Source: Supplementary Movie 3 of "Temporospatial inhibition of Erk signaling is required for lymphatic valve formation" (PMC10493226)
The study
The authors image lymphatic vessels and their valves in living zebrafish, and use mutants and inhibitors to test how Erk signalling relates to valve development.

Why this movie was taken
It is part of the basic description of sites where head lymphatics meet veins, in larvae at 3.5 days post-fertilisation; no mutation or treatment is mentioned. Green is most likely gata2a:EGFP, used here to mark valve cells (the caption does not name the line). Two panels, each with its own clock. Top: labelled FCLV-PHS LVV (lymphovenous valve between facial collecting lymphatic vessel and primary head sinus), white arrow. Bottom: labelled RFLS-CCV LVV (remaining facial lymphatic sprout and common cardinal vein), yellow arrow; its white arrow marks the FCLV-PHS LVV. Other green is not identified. Live imaging was generally by confocal in anaesthetised, agarose-embedded larvae. About 14 s, 80 frames (about 0.18 s apart by the clocks). Scale bars 30 µm.

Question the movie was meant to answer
What, if anything, do the green structures at the arrows do over several seconds, and how do the two sites compare?

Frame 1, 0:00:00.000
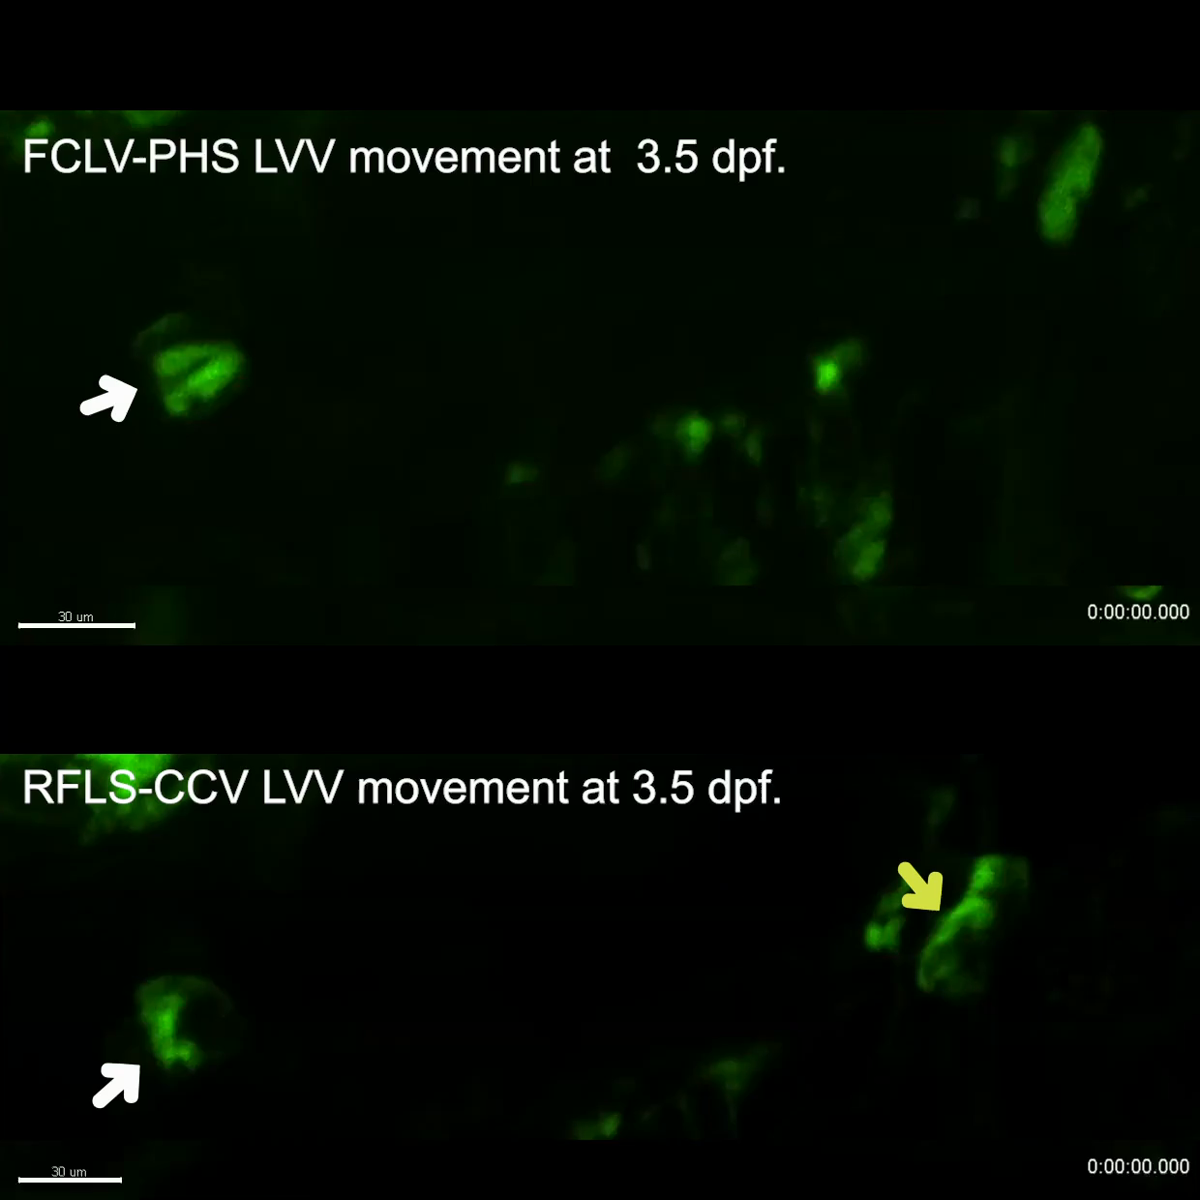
Lymphovenous valves sit where the larva's facial lymphatics empty into veins. In such valves generally, endothelial leaflets part when lymphatic pressure exceeds venous pressure and come together when it reverses, so lymph drains without blood flowing back. Gata2 is a known regulator of valve endothelium, so the reporter, probably gata2a:EGFP, should pick out valve cells; the lumens, blood and lymph are unlabelled. The recording tests whether these cells already move like working leaflets at two outlets. Heartbeat is the likely pressure source, but larval hearts typically beat two to three times per second, so sampling every 0.18 s would catch only two or three points per beat.

At the FCLV-PHS site, the valve cells form a compact wedge about 20 µm across, two bright bands meeting at one end around a narrow dark cleft, probably apposed leaflets. In the lower recording, the same type of valve instead shows a bright plate beside a dark space with a faint curved rim, perhaps a more open lumen. The difference could reflect phase, focal plane or individual anatomy. The RFLS-CCV valve cells form a longer structure, roughly 40 µm, with a bright oblique edge and a dimmer body. A single frame cannot establish opening, closure or flow.

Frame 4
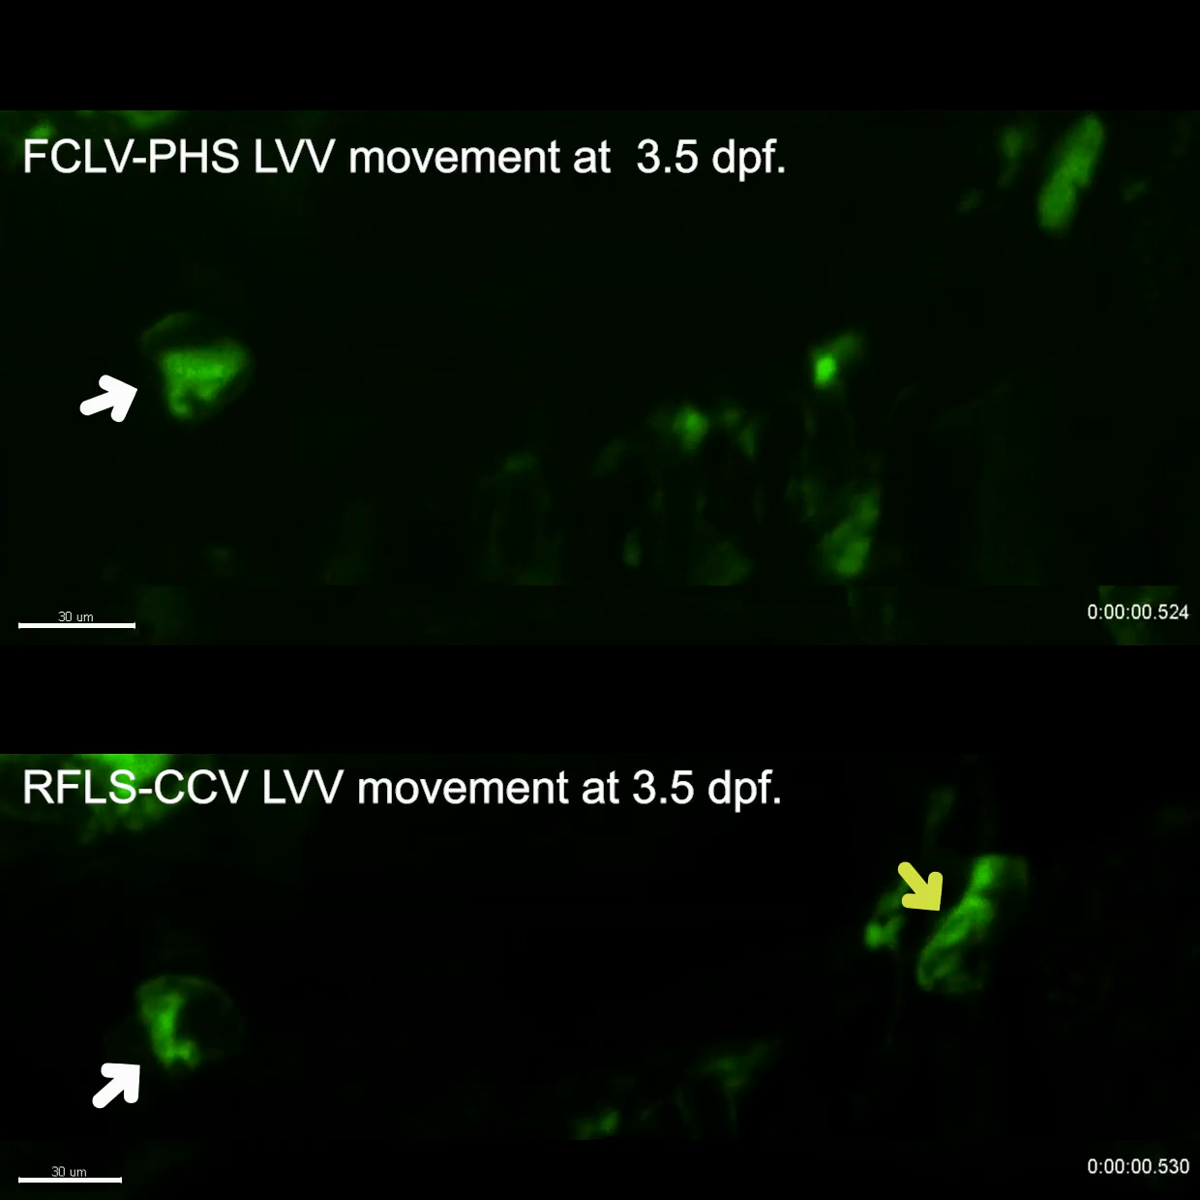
The FCLV-PHS valve cells are already moving within fractions of a second, too fast for migration or growth and more like flexible leaflets being pushed by pressure. The dark cleft between their two bands is filled by 0.16 s, partly returns at 0.38 s and is filled again at 0.52 s. A repeat of roughly 0.36 s would suit a larval heartbeat, although four samples leave aliasing possible. Other labelled cells, about 90–230 µm away, shift by 1–2.5 µm on the same alternation, so the beating heart probably rocks the tissue; some of the cleft's change may be leaflets passing through focus. Cleft visibility therefore cannot yet be read as open or closed.

At the RFLS-CCV site, one inner band of labelled cells moves on every sample: it lies against the oblique edge at 0.00 and 0.39 s and stands about 2.5 µm out in the interior at 0.16 and 0.53 s. The valve's outer outline stays put, which suggests a flexible flap on an anchored wall. The FCLV-PHS valve in that recording barely changes and never takes on the wedge form, so focal plane or anatomy now explains the difference better than phase.

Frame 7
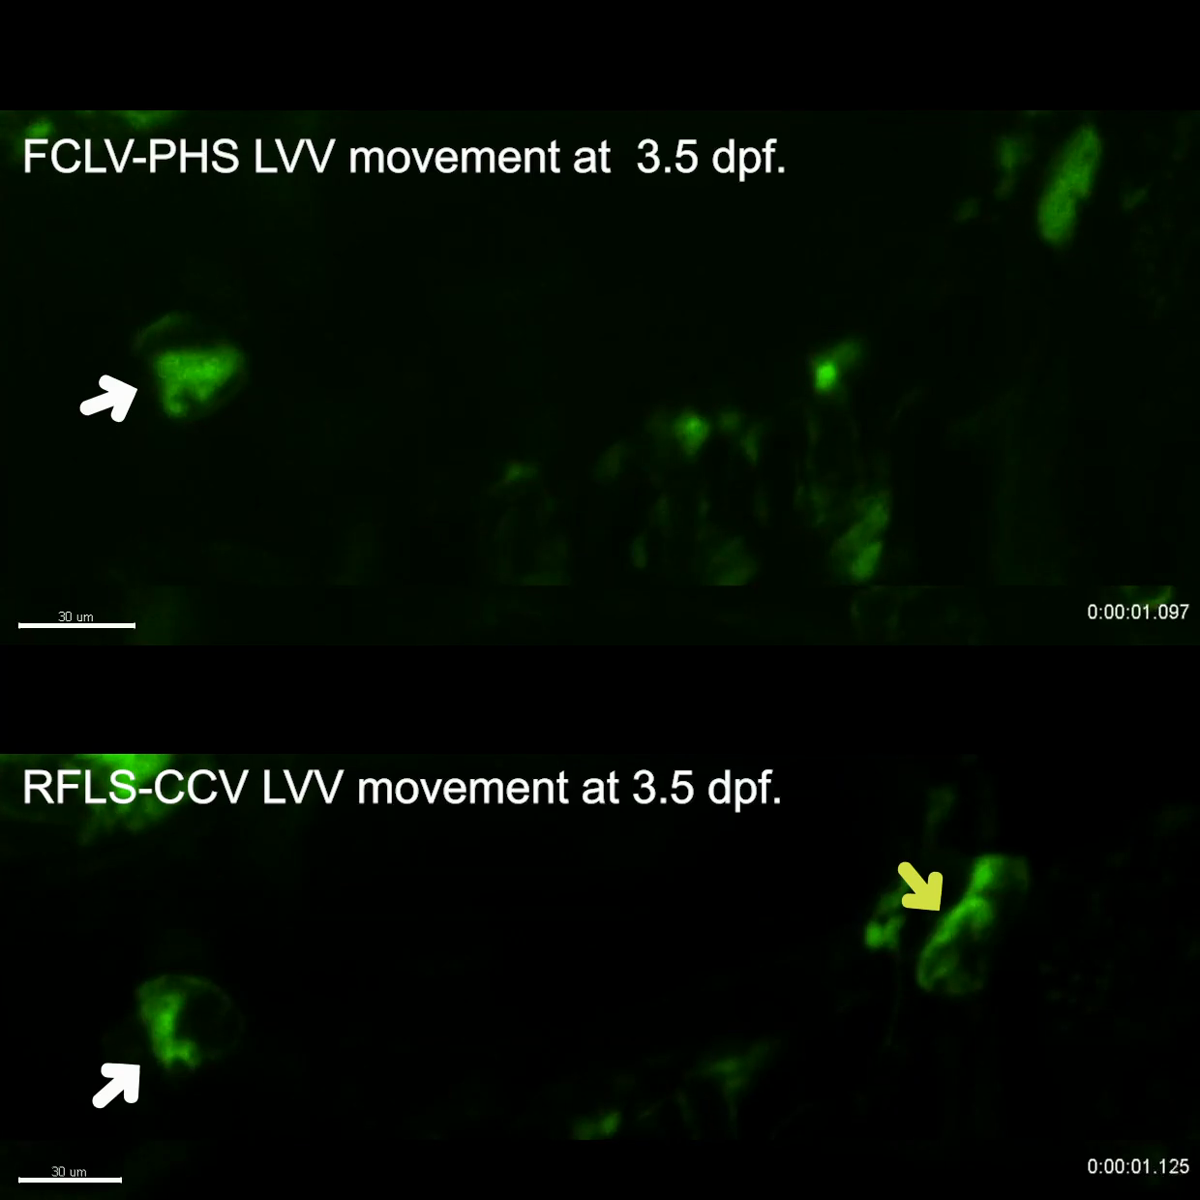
The RFLS-CCV valve again shows the clearer leaflet-like motion. One inner band of labelled cells stands away from the oblique edge (0.53 s), lies against it, leaving a darker interior (0.75 s), swings fully out again (0.89 s), and lies against it again (1.13 s). The outer wall and the labelled patch beside it hardly move, so this looks like a flexible flap on an anchored base rather than rocking tissue. Local pressure swings between lymphatic and vein probably drive it. The alternation falls on every second sample, so its true rate stays uncertain, and without a flow marker neither position can be called open.

The upper FCLV-PHS valve stays a nearly filled wedge, with no clear cleft at 0.74 s, where the 0.36 s repeat I suggested predicted one; that weakens the estimate for this site. The valve shifts about 1 µm while more distant labelled cells move 1.5–2.5 µm in another direction, so the tissue is deforming unevenly. The same valve in the lower recording barely changes.

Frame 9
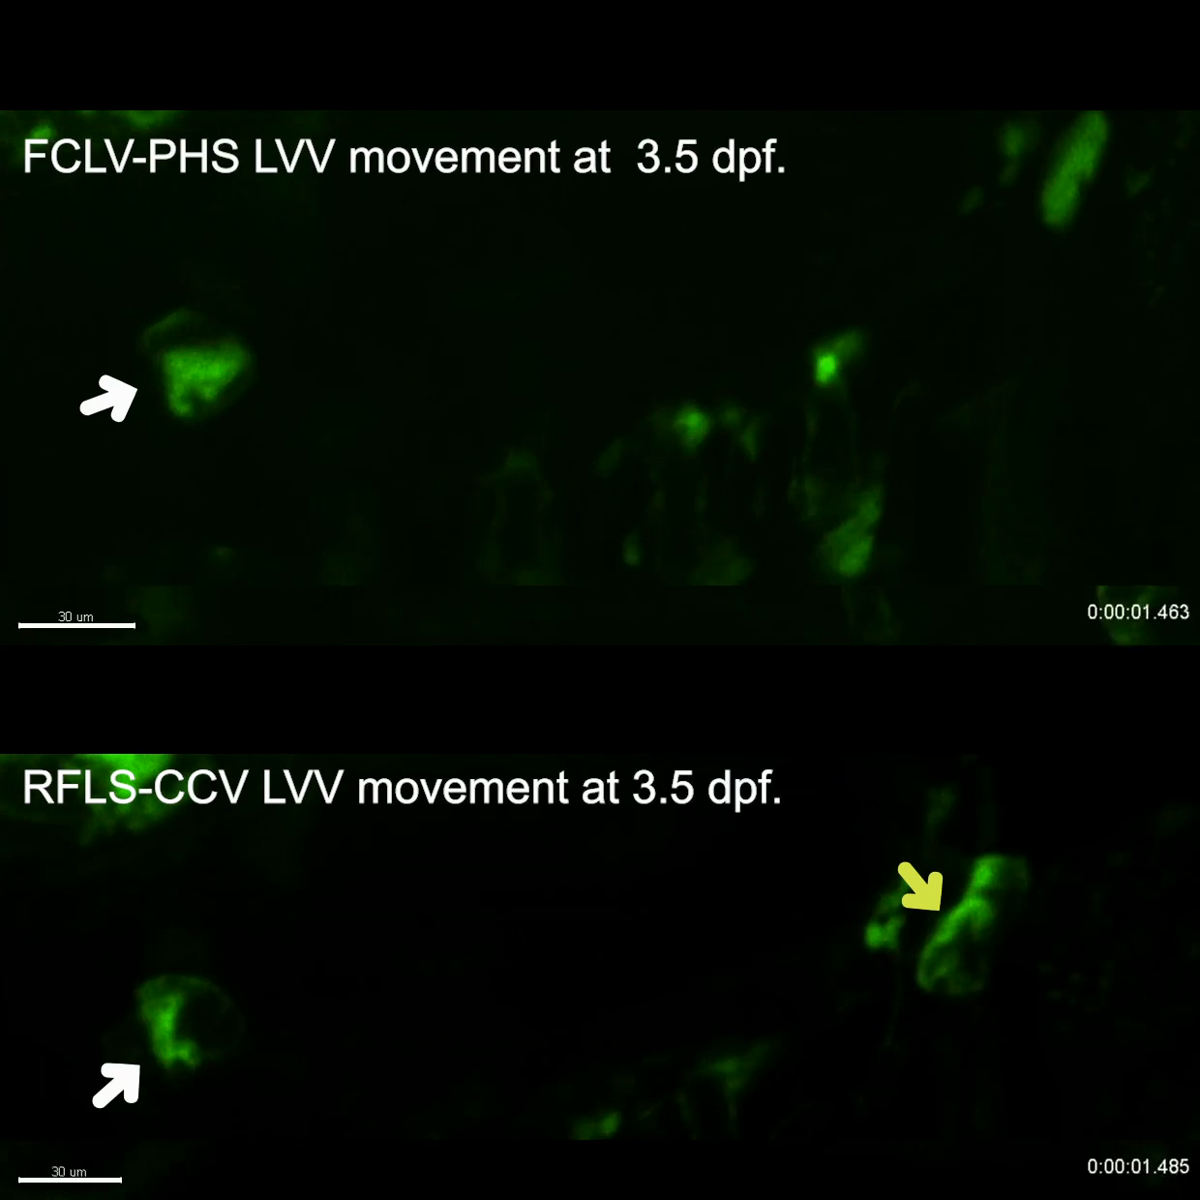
The inner band of RFLS-CCV valve cells completes another excursion: it swings into the interior at 1.27 s and lies against the oblique edge again at 1.49 s, while the outer wall and neighbouring labelled patch hold still. Outward positions at 0.53, 0.89 and 1.27 s now repeat about every 0.37 s, or 2.7 per second. That fits cardiac pressure flexing an anchored leaflet, although two samples per cycle cannot exclude a faster rhythm or show how quickly each stroke occurs.

The upper FCLV-PHS valve cells remain a compact, nearly filled wedge. They barely move until 1.24 s, then shift about 1.5 µm by 1.46 s without a clear cleft opening. Neighbouring labelled cells move farther over the same interval, roughly 2–4 µm, so tissue displacement probably explains much of this change. The FCLV-PHS valve in the lower recording is again unchanged. So far, repeated leaflet-like bending is clearer at the RFLS-CCV outlet, but neither site yet demonstrates opening or flow.

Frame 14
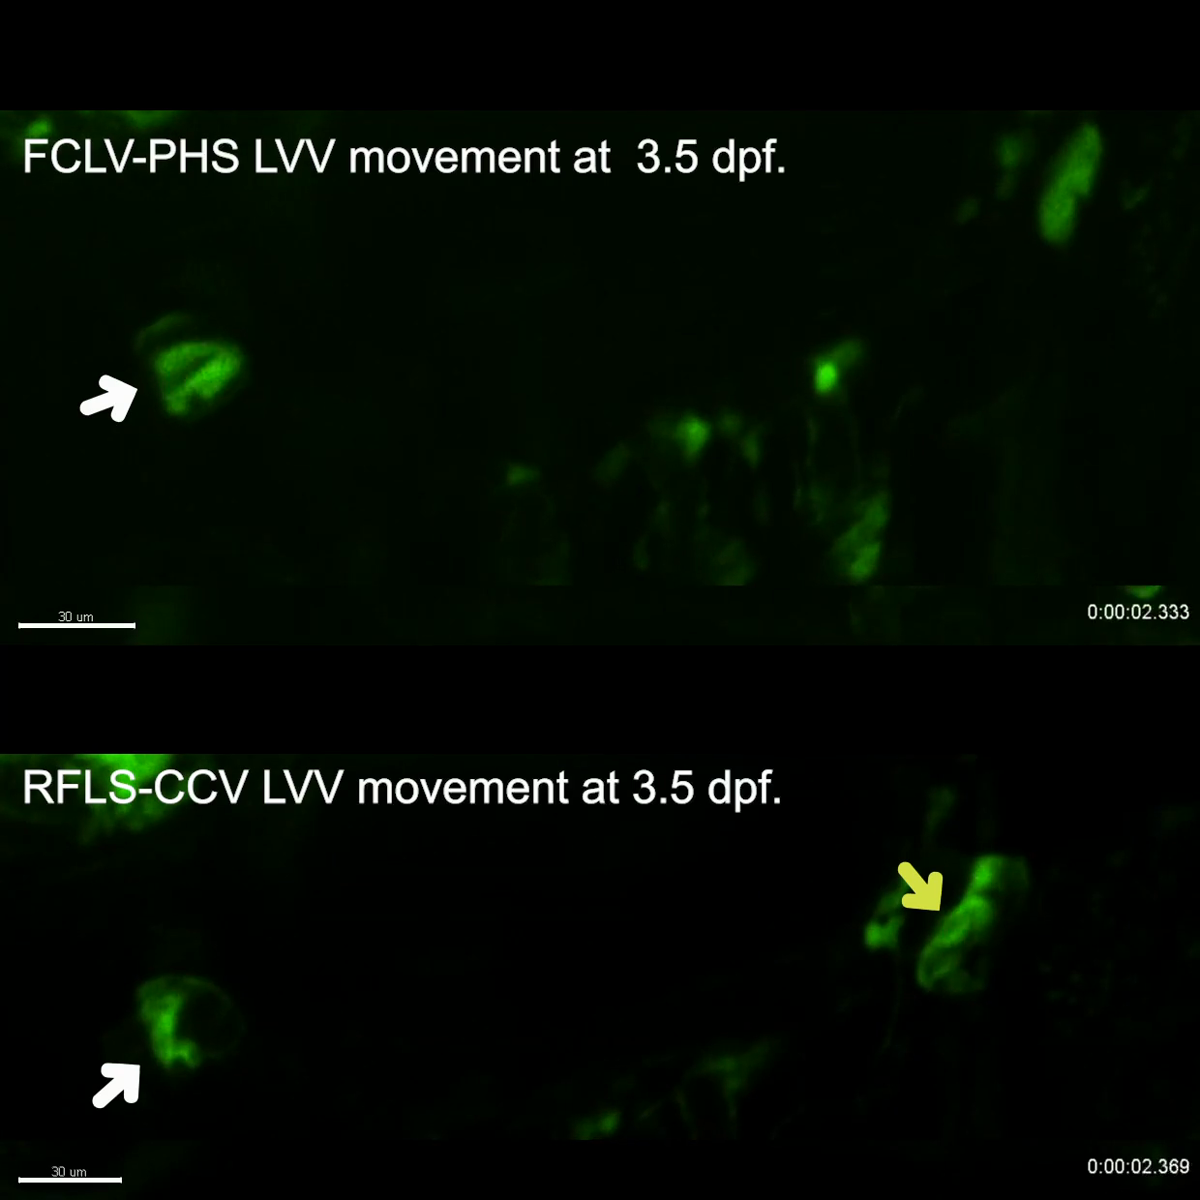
The FCLV-PHS valve cells separate into two bands again: they stay a filled wedge through 2.19 s, then show a narrow dark cleft at 2.33 s, within one sampling interval. The upper band bows outward as the cleft appears, while the faint rim just beyond it keeps its place, so the two bands part locally; a fast change of this kind suits hinged leaflets. An elongated labelled cell more than 200 µm away was displaced by about 2.5 µm at 1.83 s without any cleft, and is at rest when the cleft appears, so tissue rocking does not account for it, although leaflets moving through focus still could. The cleft was last clear at 0.38 s, so this phase is caught only occasionally.

The RFLS-CCV inner band keeps flexing against its steady outer wall, reaching into the interior near 1.64, 2.00 and 2.37 s. The motion remains regular, but the 0.37 s repeat spans exactly two frames, whose spacing itself alternates, so my 2.7 per second is provisional. The lower FCLV-PHS valve again hardly moves. Opening and flow remain unproven.

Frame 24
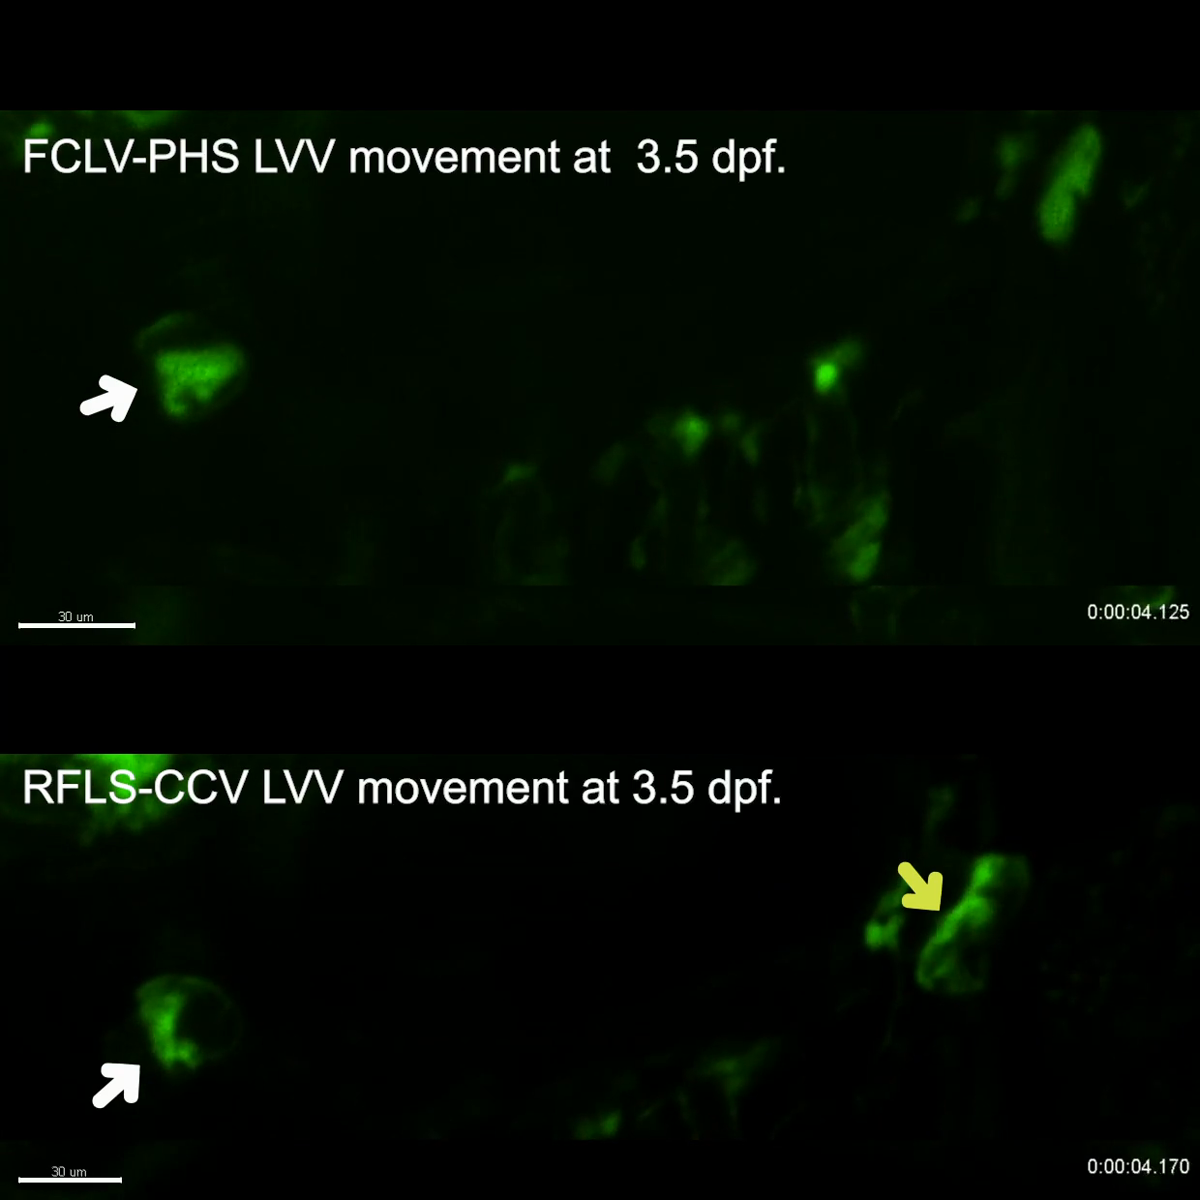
The FCLV-PHS valve cells are closely packed again by 2.55 s and stay so in every sample through 4.13 s, so the separation lasted less than about 0.36 s. The cells bunch together with a flat upper margin and a notched lower edge, leaving a dark gap before a faint outer rim, probably the vessel wall. That would fit leaflets that bow apart and fall back together, though movement through focus could look similar, and further brief separations may fall between samples.

The RFLS-CCV inner band keeps flexing, but its timing slides against the sampling. It is out at 2.73 s and near the oblique edge at 2.94 s, is caught in mid-stroke at 3.30 and 3.45 s, and then is out at 4.03 s and in at 4.17 s, on the opposite frames from before. A steady cycle of about 0.37 s, slightly longer than two samples, accounts for this slide. That is 2.7 strokes per second, close to the 2.1–2.3 heartbeats per second reported for slightly younger tricaine-treated larvae at about 20 °C [PMC13498993], so a cardiac drive is likely although the heart is not in view. The outer wall and the lower FCLV-PHS valve barely move.

